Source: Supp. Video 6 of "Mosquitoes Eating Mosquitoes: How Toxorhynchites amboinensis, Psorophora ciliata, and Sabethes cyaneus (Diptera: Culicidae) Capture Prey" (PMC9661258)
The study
The authors film larvae of three predatory mosquito species at high speed through magnifying optics and compare how they capture live mosquito larvae.

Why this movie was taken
It is one of the recordings of the obligate predator Tx. amboinensis. A last (fourth) instar predator larva sits in water in a well slide; a live fourth instar Aedes larva (label "Ae."; the paper's figure for this species uses Ae. aegypti) is held in front of it by its anal papillae with jeweler's forceps. The forceps and the larva they hold are the presented prey; the other larva is the predator. Single view, 16 mm colour negative film through a stereomicroscope, later transferred to video; natural colour, no stain or marker. Filmed at 340 frames per second, 0.75x; the label says playback is slowed to 50%. Many frames in the file are repeats, so the exact time per frame is uncertain. No clock or scale bar is visible in the frames supplied.

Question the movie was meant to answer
How does the predator larva strike at the prey, which parts of its body move, and how is the prey held and handled?

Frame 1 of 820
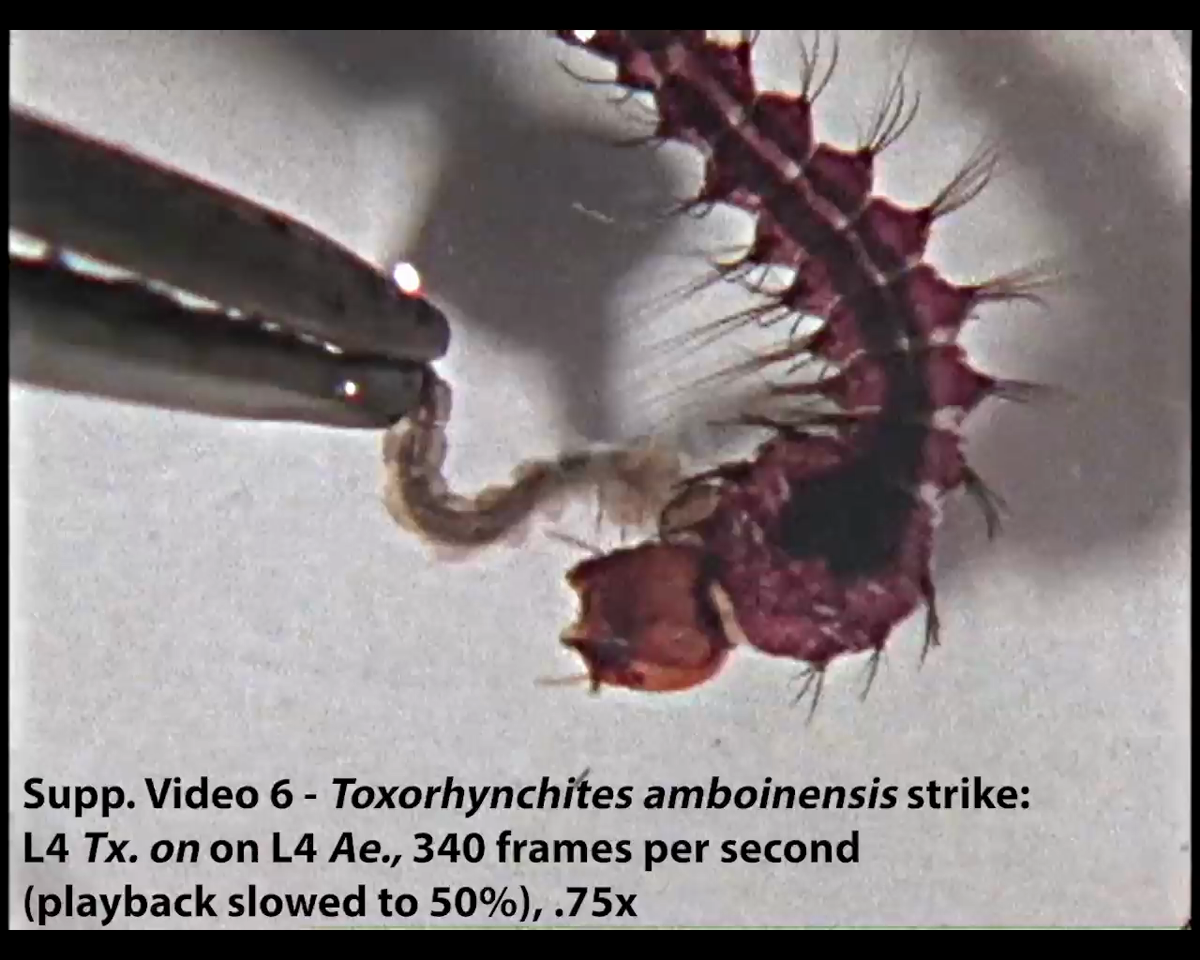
This fourth-instar *Toxorhynchites* larva is an ambush predator facing a tethered filter- and browse-feeding *Aedes* larva. Its working parts are a hard head capsule with toothed mandibles and stiff, prehensile lateral palatal brushes, a flexible neck membrane, a broad fused thorax, and a soft segmented abdomen whose long setae can sense nearby water movement. Work on predatory mosquito larvae suggests that the abdominal wall pressurises the hemolymph, which launches the head by stretching the neck while the brushes open and the mandibles seize the prey. The movie tests which of these parts move, and in what order.

The predator is still in its pre-capture state. Its head is turned sideways on the bent thorax, close to the body, with only a narrow pale band of neck membrane exposed, and no mouthpart visibly grips the prey. Dark material fills the gut, widest in the thorax, so it has probably fed before. The pale *Aedes* larva, held at its tail end, bends so that its thorax and what appears to be its oval head lie against or just beside the predator's thorax, behind the predator's mouthparts. Setae there are probably already signalling touch or water motion, but one frame cannot show whether the predator has responded.

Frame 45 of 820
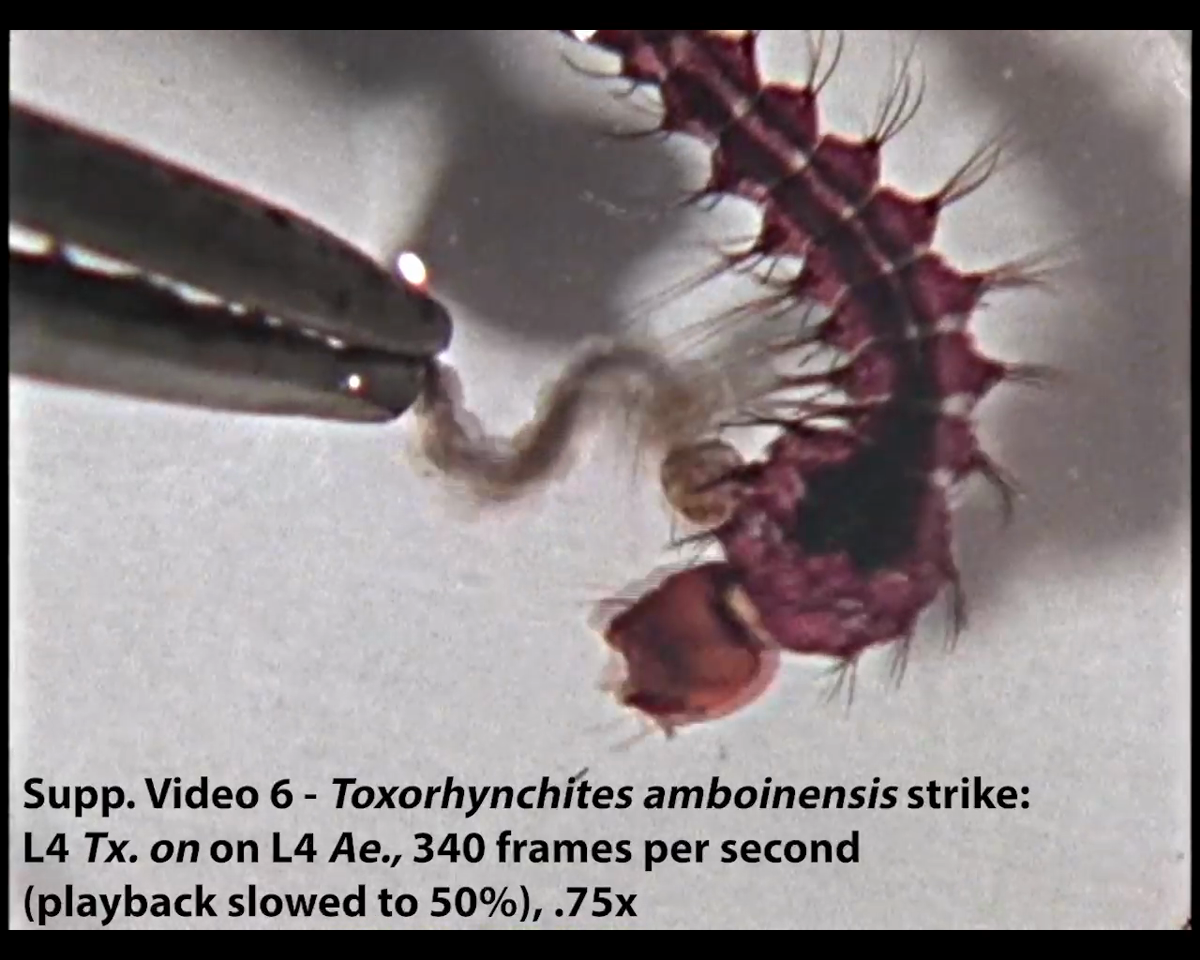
The predator is slowly reorienting its front end, not yet striking: its head capsule swings away from the *Aedes* larva until the mouthparts point obliquely away from the prey, while the thorax shifts slightly back from it. The neck membrane tilts along with the head but remains a narrow band, so there is no sign yet of the neck extension expected from a pressure-driven launch. Muscles of the neck and thorax probably produce this gradual turn. It could be a flinch from contact or a wind-up that gives the head room to swing back; a push from the prey may contribute to the shift.

The prey's body bends into a deeper S between its held tail and its head, probably by active flexing. Its rounded head is now clearer, supporting the earlier identification, and remains beside the predator's thorax among its stiff setae. Those setae are well placed to signal touch, but the mouthparts still hold nothing.

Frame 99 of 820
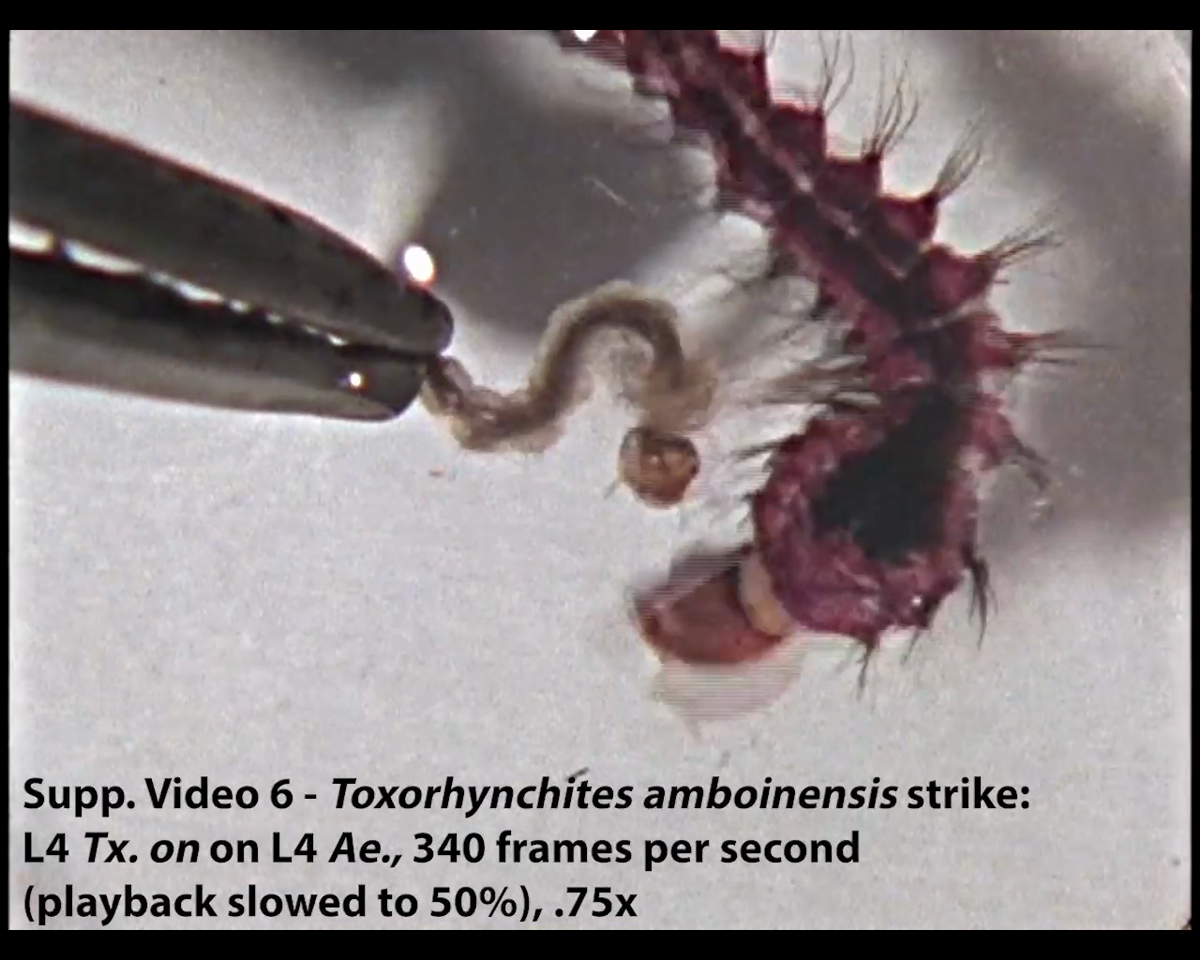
The predator now launches its strike. For most of this interval its head keeps turning slowly away from the prey with the neck membrane still a narrow band. Meanwhile the *Aedes* larva's flexing and the predator's slight retreat open a gap between prey head and predator thorax, so direct contact is lost before the fast movement begins.

Only at the end, within one original film image, does the head capsule swing back toward the prey as the neck membrane widens into a broad pale collar on both sides of the head base. The thorax jerks at the same moment and the front abdominal segments crowd together, their visible spacing shrinking by roughly a tenth. Collar widening together with abdominal shortening is what a squeeze of the abdomen forcing hemolymph forward should look like, although sharper bending or tilt of the abdomen could also shorten it in this view, and pressure itself is not visible. Neck muscles probably steer the swing.

The earlier turn away now looks more like a wind-up, though a flinch followed by a strike remains possible. Water movement sensed by the setae may have been the trigger. Nothing is gripped yet. The doubled head outline is partly two film images overlapping, and it hides whether the brushes or mandibles have opened.

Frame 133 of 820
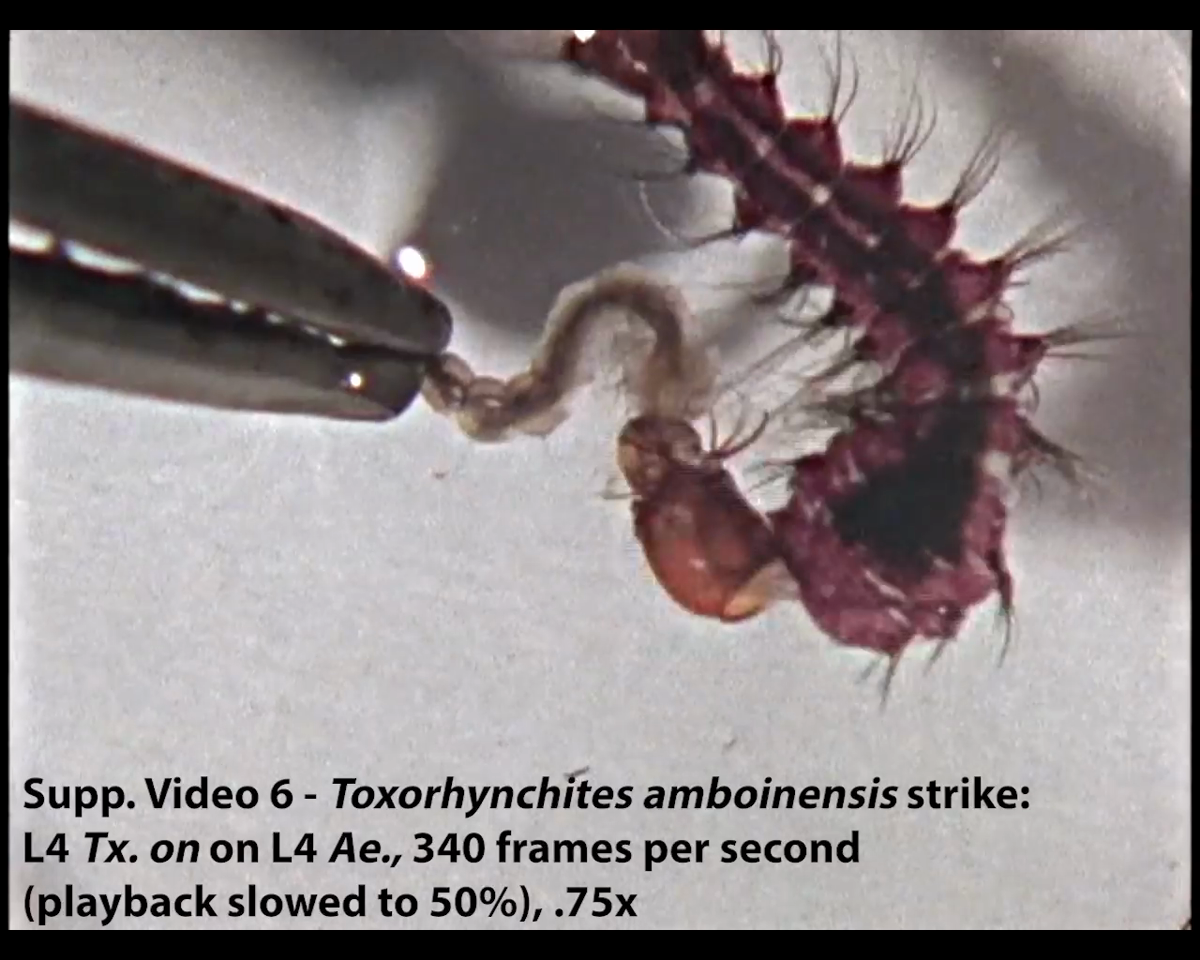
The predator's strike reaches its target: its head capsule swings sideways into the *Aedes* larva and brings the mouthparts against the prey's head. Contact comes just two film images after the head was last at rest, which would be about 6 ms if no film frames were dropped in transfer. In the contact image a dark tuft with a long filament already stands out from the mouth edge nearest the predator's thorax, so at least one lateral palatal brush has probably opened by the time of contact. The head then rotates further into line with the prey, and several stiff curved filaments splay beside the prey's head, ready to hook it toward the mandibles. The mandibles themselves and any bite remain unresolved.

The neck membrane, broad on both sides as the swing began, now shows mainly on the side away from the prey, while the head's inner edge lies close to the thorax. The strike therefore combines extension with a sideways bend: pressure may push the head out and neck muscles steer it. The front abdominal segments stay crowded and the thorax shifts back, possibly recoil.

The prey's head is displaced toward its held end, but its body barely changes, suggesting contact outpaced any escape response.

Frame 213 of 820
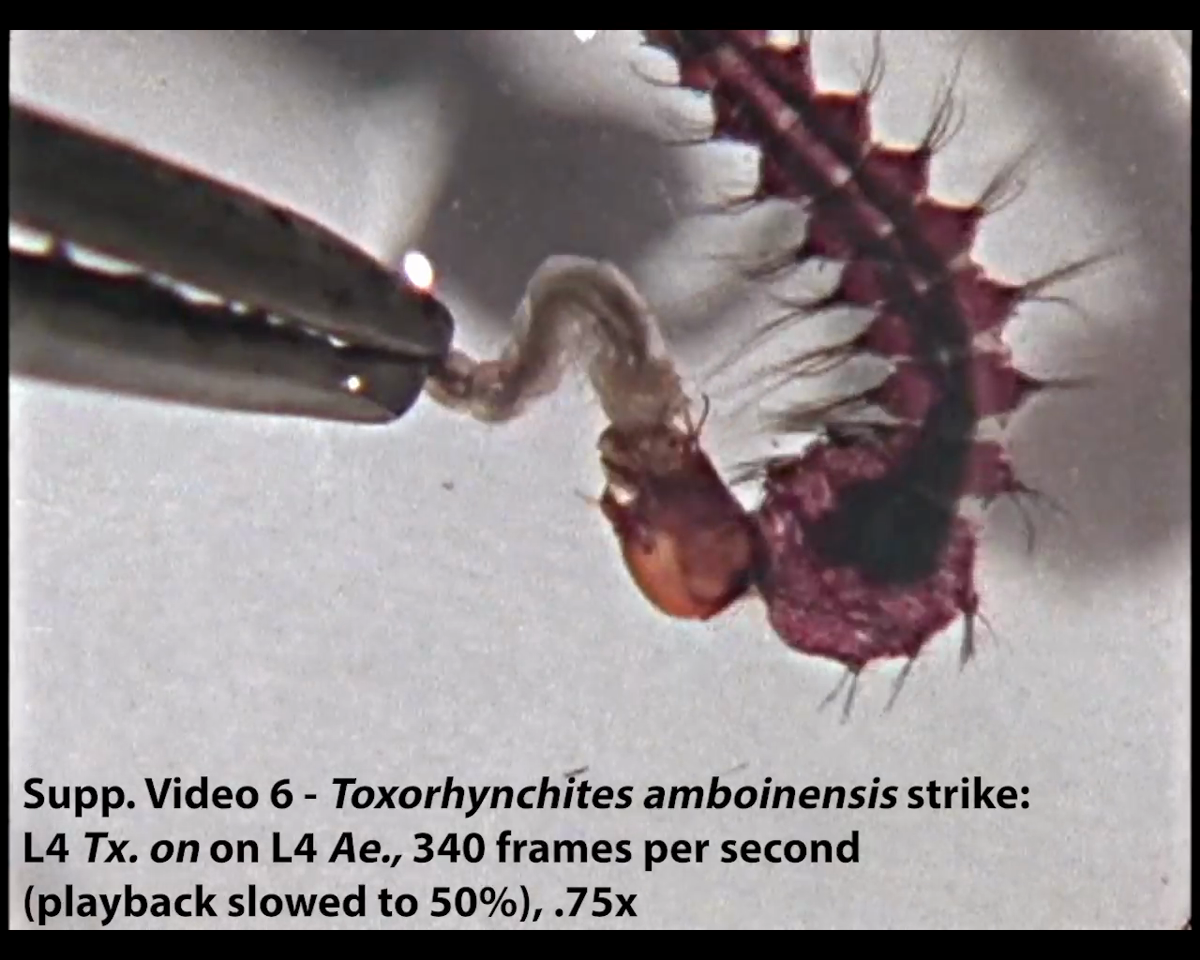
The predator changes from striking to holding: it keeps the *Aedes* head at its mouthparts while drawing its own head back toward the thorax. The prey's head settles deeper between the mouthparts, and the splayed curved filaments gather into a tighter, more upright group against it. This supports their being palatal brushes that hook and retain prey. Mandibles have probably closed too, but a bite is not resolved.

The pale neck collar shrinks until it is almost hidden, gradually compared with the abrupt strike. Meanwhile the front abdominal segments look more widely spaced, and the dark gut contents narrow in the thorax and form a clearer column into the abdomen. Relaxing abdominal muscles and falling hemolymph pressure could explain all three, with neck muscles pulling the head in; a roll of the body could also alter how the gut appears.

The thorax creeps toward the tethered prey, whose bent body shifts slightly toward the forceps without a vigorous escape movement.

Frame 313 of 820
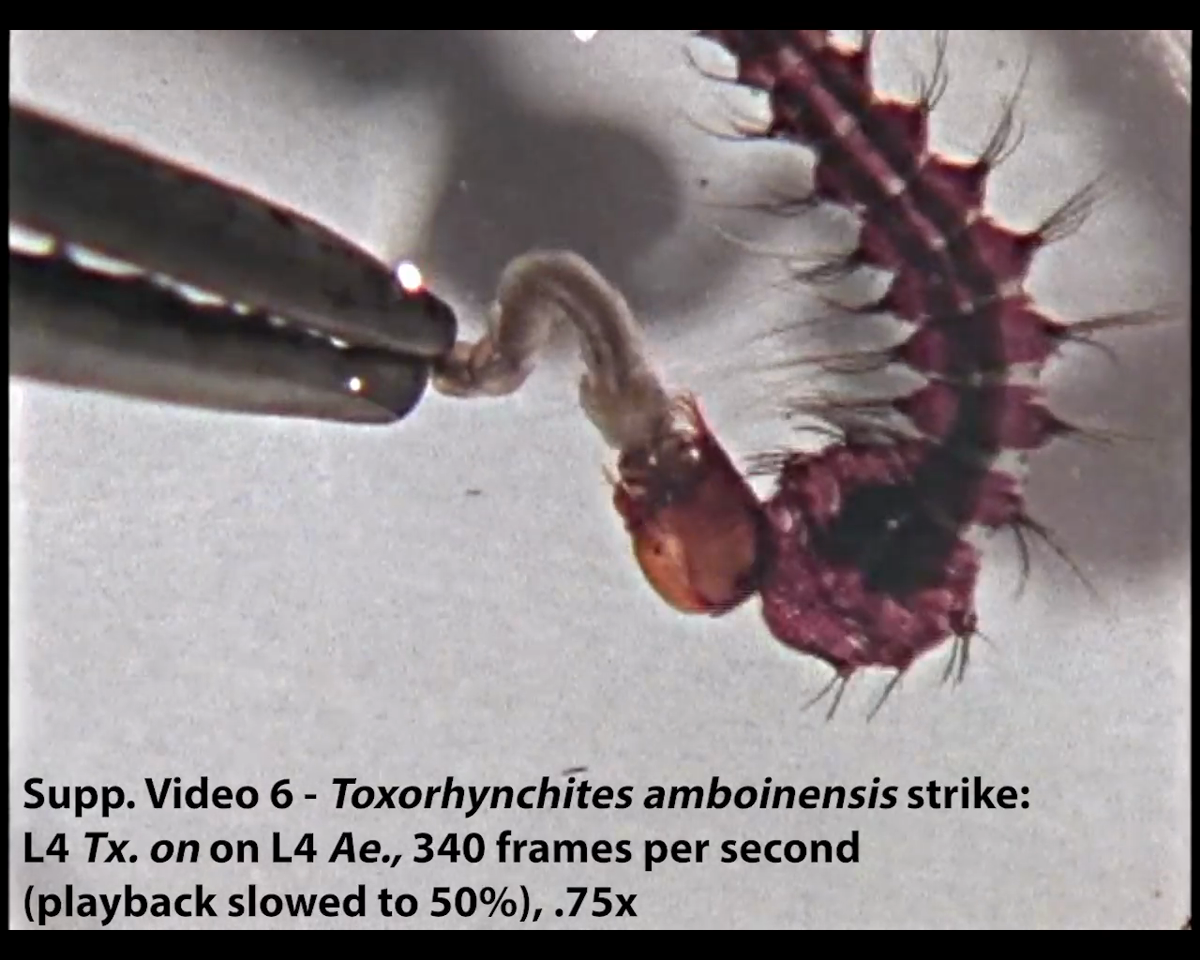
The predator works its catch deeper into the mouthparts, first by pressing forward and only then by starting to pull. Its head keeps advancing toward the prey and the forceps for about half of this interval, stops, and then begins to back away with the prey's head still inside. The *Aedes* head now sits further between the mouthparts, and the palatal brush filaments have folded from upright down against the prey, as they would when drawing it toward the mandibles. A dark hook at the outer front corner of the predator's head stands open and then narrows its gap; it could be a mandible or the base of the other brush, so a bite is not established.

The prey's arch is pushed toward the forceps during the advance, and its front body lies in a straight diagonal as its head is drawn in, with a clear bend left near the held tail. The predator's front abdomen swings away from the prey while its thorax shifts little, so trunk muscles may be preparing the pull, although passive drift could contribute.

The neck stays retracted, suggesting that this intake relies on mouthpart and neck muscles rather than renewed pressure-driven extension. The prey shows no vigorous thrashing, but that alone cannot show it is disabled.

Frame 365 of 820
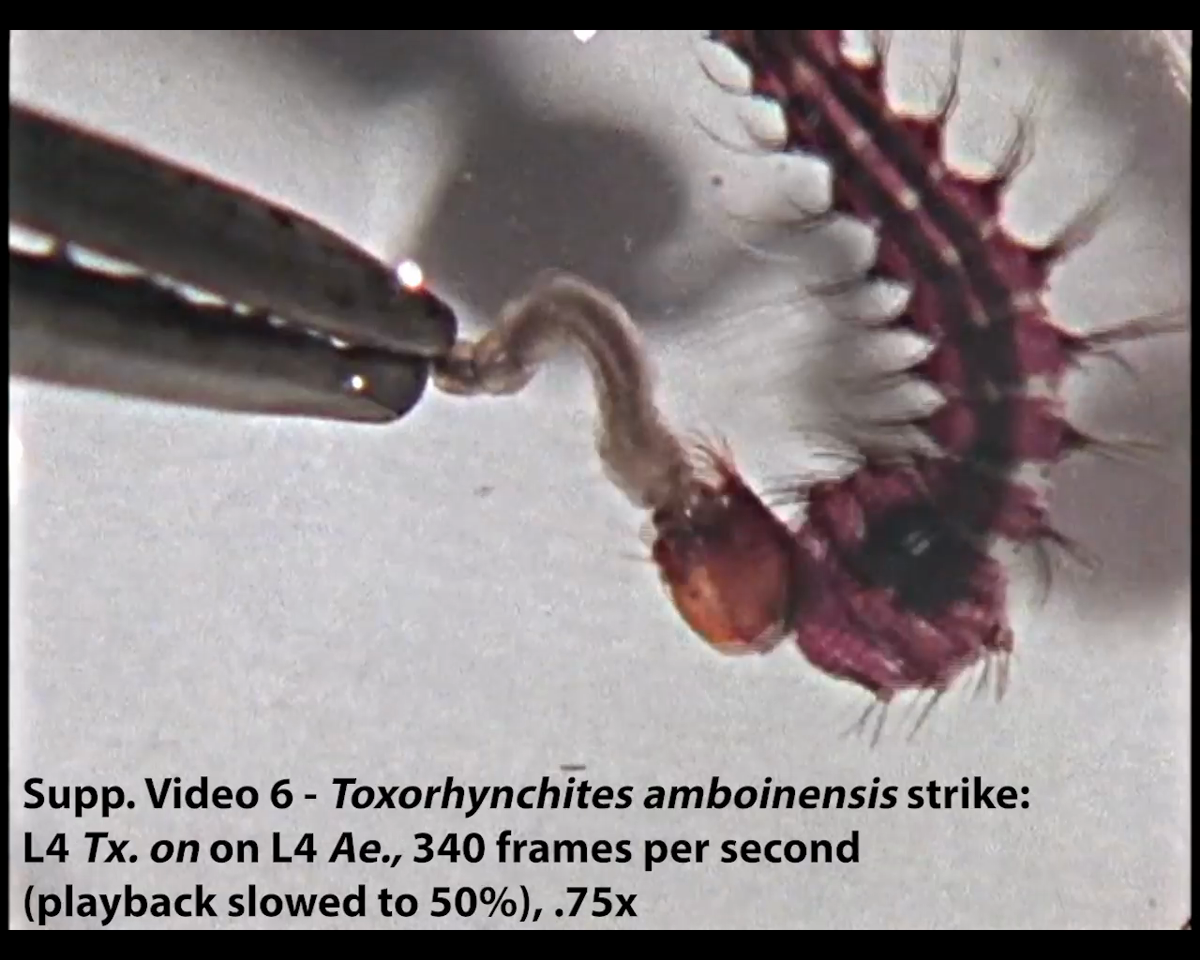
The predator now hauls its catch with the whole front of the body. Its head, thorax and front abdomen all move away from the stationary forceps in steady steps, the head farthest and the abdomen least, as the head also begins to turn slowly on the thorax. Because the thorax now travels too, the pull probably comes from trunk muscles bending the body farther back, out of view, with neck muscles adding the turn, although drift could contribute.

The prey's arch flattens and its front body follows the predator while its head stays lodged in the mouthparts, so the grip holds as the prey is drawn out. The neck remains retracted, which would pass this load directly from head to thorax.

The palatal brush filaments spread steadily into an arch over the prey's head, without a stroke of opening and closing. One straighter bristle stands apart from them; it resembles the single bristles seen at the front corners of the head before the strike, so it may belong to the antenna rather than the brush. The dark hook at the outer corner of the head comes to lie closed. The prey still does not thrash.

